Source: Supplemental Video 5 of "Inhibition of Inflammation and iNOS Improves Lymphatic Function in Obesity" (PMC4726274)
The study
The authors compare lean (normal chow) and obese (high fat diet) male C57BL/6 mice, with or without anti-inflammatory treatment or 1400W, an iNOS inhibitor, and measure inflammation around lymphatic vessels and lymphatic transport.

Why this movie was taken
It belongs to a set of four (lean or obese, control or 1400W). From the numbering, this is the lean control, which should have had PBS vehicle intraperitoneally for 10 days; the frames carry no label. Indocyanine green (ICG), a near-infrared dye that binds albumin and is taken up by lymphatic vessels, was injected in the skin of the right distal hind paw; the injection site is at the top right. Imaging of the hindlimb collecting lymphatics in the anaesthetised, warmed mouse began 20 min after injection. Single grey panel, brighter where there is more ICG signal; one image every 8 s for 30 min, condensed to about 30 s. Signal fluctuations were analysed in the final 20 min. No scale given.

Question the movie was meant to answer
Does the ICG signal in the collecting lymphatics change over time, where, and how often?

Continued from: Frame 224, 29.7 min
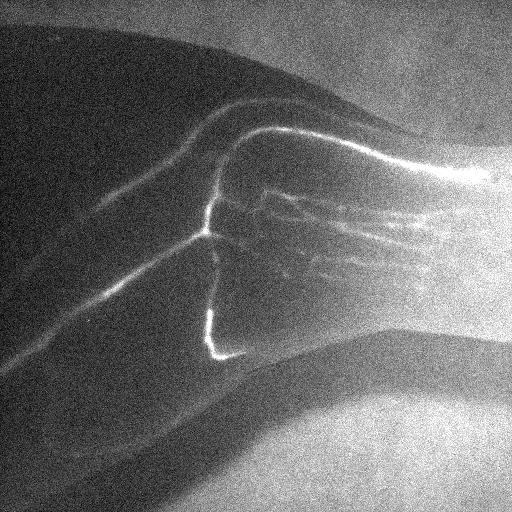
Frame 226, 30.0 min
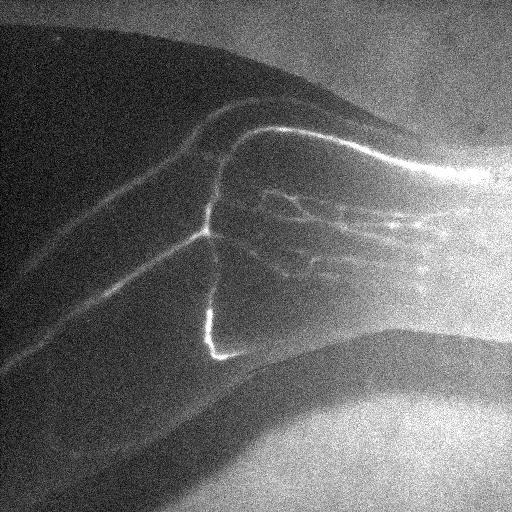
The collectors end the recording still pumping, and the branch shows its valve-like behaviour once more. At 29.9 min dye is packed into the short bright stretch while the vessel beyond it thins; 8 s later that stretch dims and the column beyond refills to the edge of view. A lymphangion filling behind a valve and then ejecting through it would do this.

In the long collector, dye passes the point where it stopped abruptly and spreads evenly almost to the edge, as if a valve there had opened. The side connection is clearest beside the full bend at 29.9 and fades as the bend empties, so crossover may again add to this refill. The link's bolus near the fork spreads into a thread.

The signal therefore fluctuates in both collectors, the branch and the dermal inlets, with the better-sampled collector cycles about 30-50 s apart but irregular. Contraction is inferred from dye, and any effect of obesity or 1400W needs the companion movies.

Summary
Dermal lymphatics take up albumin-bound ICG at the paw and pass it to two collectors, whose muscular, valved segments probably pump it up the leg. The long collector empties and refills from the first half minute; the second ejects along its crest and past its bend. Its branch filled to the edge of view by about 4.0 min. Dermal channels joined progressively: a link to the fork at 3.6 min and an upper inlet, faint at first and continuous by about 12.1 min, both then delivering pulses.

Supply also changed slowly. The long collector's crest lost about half its signal in the first 3-4 min. The second collector weakened from about 5 min, fell to a lull at 7.9-9.6 and refilled from paw to fork within 8 s at 9.7; delivery rose again at 22.7. From about 13 min, several of its ejections coincided with, or came just before, surges in the long collector. In the branch, dye gathered at one fixed place and then spread beyond it, which suggests a valved lymphangion rather than a travelling packet.

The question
The ICG signal changes over time in both collectors, the branch and the dermal inlets; the angled stretch stays bright. In the final 20 min the long collector's proximal course empties about 23 times (1.2 per min; typically 30-70 s apart, median 48 s over the whole movie), the second collector's crest about 15 times (0.75 per min, irregular), and the branch about 28 times (1.4 per min). The upper inlet empties about 30 times. These are minimum counts: 8 s sampling would miss or merge fast contractions. Whole-image brightness changes mean that only signal relative to nearby tissue counts, and after 27.9 min the paw side is too bright to read. Contraction is inferred from dye, and effects of obesity or 1400W need comparison across animals.

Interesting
1. A short vessel beside the bend fills with the bend, at the moments when the fork and branch beyond are emptying. After 10 min the long collector has eight large surges; all rise from its junction with this vessel rather than from its crest, and seven come within 16 s of the second collector's crest emptying. It is probably a pressure-relief route toward the long collector. I am fairly confident of the connection, moderately of the direction, because a valve or a shared contraction at the junction could look similar. Faster imaging with dye entering only one collector would test this.

2. The second collector's supply fails for about two minutes and returns within 8 s, while other vessels carry on. Upstream pumping stopping and restarting, or a valve opening, would explain the speed. The change is clear; its cause is unknown. Imaging the paw and leg together, with constant dye infusion and pressure measurement, could separate them.

3. The angled stretch stays bright while its neighbours cycle: outside its overexposed core it varies by only about 3%, against roughly a quarter in the long collector. It may be shallow, have weak contractions, or sit before a high-resistance outlet. The persistence is certain, the cause a guess. Depth-resolved imaging, then staining for muscle and valves, would distinguish these.

